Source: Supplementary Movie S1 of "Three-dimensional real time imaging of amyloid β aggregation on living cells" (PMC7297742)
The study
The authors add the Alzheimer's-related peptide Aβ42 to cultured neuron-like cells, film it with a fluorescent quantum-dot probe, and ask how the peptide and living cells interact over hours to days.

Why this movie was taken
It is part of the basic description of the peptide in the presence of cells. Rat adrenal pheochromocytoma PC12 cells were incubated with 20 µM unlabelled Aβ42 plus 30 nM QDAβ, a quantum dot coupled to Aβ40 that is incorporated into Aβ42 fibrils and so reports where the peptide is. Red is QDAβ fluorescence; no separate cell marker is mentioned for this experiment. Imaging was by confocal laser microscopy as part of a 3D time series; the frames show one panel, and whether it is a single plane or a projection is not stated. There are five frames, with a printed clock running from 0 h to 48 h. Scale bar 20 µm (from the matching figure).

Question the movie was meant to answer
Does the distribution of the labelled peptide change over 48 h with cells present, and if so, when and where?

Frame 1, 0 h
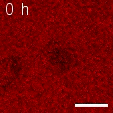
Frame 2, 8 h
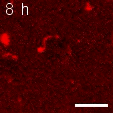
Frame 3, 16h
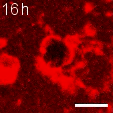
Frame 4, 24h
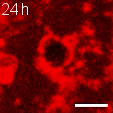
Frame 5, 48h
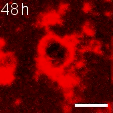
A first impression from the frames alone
Isolated aggregates hold their place and nearly their size while the collar keeps thickening. Seen: a small clump present by 8 h, apparently the same one within about 2 µm, is still only about 3 µm wide at 48 h. Two larger clumps keep their size and relative position from 16 to 48 h, while the collar closes and thickens. Established: if free peptide simply added to exposed fibril surfaces, existing clumps should also grow. Inference: late gain is selective for the cell border, through cell-driven gathering of aggregates or a membrane that favours growth. The stable clumps also argue against higher gain or blur as the cause of the thicker collar. A new deposit away from the collar shows the selectivity is not absolute.

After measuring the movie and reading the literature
Lone amyloid clumps stall; one ring closes inward
In one field, three amyloid clumps lying away from cells stayed in place without spreading from 16 to 48 hours, while the amyloid ring around one of two cells stayed unchanged to 24 hours and then thickened mostly inward by 48 hours, which is too little to show that late amyloid goes selectively to cells.

What is missing comes first: no cell marker, no unsaturated stack and no cell-sized inert control exists for this movie, so no mechanism for the late change can be tested here.

The reader saw isolated amyloid clumps holding still while the coat around a cell kept thickening. The first half is right for 3 of 3 named clumps from 16 to 48 h: they stay within about 1 µm and do not spread, 7.3 to 5.5, 27 to 22 and 56 to 43 µm². They were not stable from the start: the two already visible at 8 h enlarged about six- and three-fold by 16 h.

The second half needs correction. The ring is unchanged from 16 to 24 h (4.4 and 4.1 µm), then reaches 6.1 µm at 48 h, mostly inward, with the dark centre shrinking from 184 to 135 µm². Brightness scaling and blur do not reproduce this, so the reader was right that display gain alone is not the cause.

Selective late growth at cell borders does not follow. It rests on 1 of 2 cells: the neighbour's cap does not spread (187 to 167 µm²). By summed signal, the main ring gains 1.3-fold from 24 to 48 h and the lone clumps 1.2- to 1.4-fold; only the inner rim stands out, at 2.85-fold. The biggest gain anywhere is a new deposit outside the ring, while another nearly disappears. Frame 5 matches the top view of the 3D volume, so I infer a projection, in which a smaller hole could mean a rounding or dying cell, or deposit riding up its sides. Published side views also deepen between time points, although little from 24 to 48 h.

Why do lone clumps stop spreading? Most simply, free peptide runs low, an inference. Background drops by 8 h, though it rises again at 16 h. In cell-free S8, 61 regions rise together and slow, though they still gain about 25% over the last 6.5 h; the supplement plots the plateau. In S4, at lower peptide, the same kind of measurement finds lone clumps in place but growing, 569 to 787 and 639 to 1227 px between frames 71 and 101. The contrast therefore does not repeat in the one movie able to test it, which ends at 25 h.

The paper reports growing aggregate at cell edges, the cell-free plateau, a possible size limit and fewer aggregates around cells after actin inhibition, but never compares lone clumps with the coat. Related work reports saturation within about a day and surface-favoured aggregation. This is a small descriptive case of known behaviour, in one field over one interval.

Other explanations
1. Late gain selective for the cell border, by gathering or a favourable membrane (about 15%). For: 1 of 2 cells gains ring thickness while 3 of 3 lone clumps do not spread; paper shows fewer aggregates around cells with cytochalasin D (Fig. 7B), at 24 h. Against: the other cell's cap does not spread; summed-signal gains of the main ring and lone clumps overlap; largest gain lies outside the ring; ring flat 16-24 h; in S4, frames 71-101, lone clumps gain 1.5- and 2.1-fold against 1.6-fold (noisy) near the cell.
2. Projection depth or vertical shift as main cause (about 15%). For: depth changes between time points and a projected dome can change its hole without new peptide. Against: depth changes little (about 33 to 35 µm) when the ring changes, and more when it does not. The new upper deposit lies about 16-26 µm high (by eye), within earlier depths if stack bottoms were aligned.
3. Gain, blur or saturation alone (under 5% for the hole closure): simulated gain and blur fail.
4. Fixed upper clump size, suggested in the paper's Discussion (about 5%). Against: 3 lone clumps stall at about 6, 22 and 43 µm².

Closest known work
Nearest: PMC7297742 (source, opened): periphery build-up, cell-free plateau, possible size limit, actin dependence. Left as new: only the descriptive contrast of 3 static clumps and 1 inward-thickening ring between 24 and 48 h. PMC7139405 (opened at passages): quantum-dot Aβ signal without cells plateaus at about one day; no cells. PMC8685982 (opened at passages): Aβ covers and anchors endothelial cells, aggregation called saturated after about 20 h; other cell type, no lone-clump sizes. PMC5372363 (opened at passages): Aβ42 aggregates on mica where bulk solution does not; no living cells. PMC4050984 and PMC3722456 (abstract openings only): sigmoidal growth and clustering of plaques in mouse brain.

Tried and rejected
Gain and blur simulations fail to close the hole. Drift and scale change rejected. Growing stack depth found, but its timing does not fit the 24-48 h change. S4 near-cell totals fluctuate too much (cell and bright neighbours move) for a firm growth rate. S4 clump C moved or fragmented late and was not relied on. S8 regions were segmented on the last frame, which favours regions that end bright. Outer ring edge is unreliable along rays that run into attached deposits; medians used.

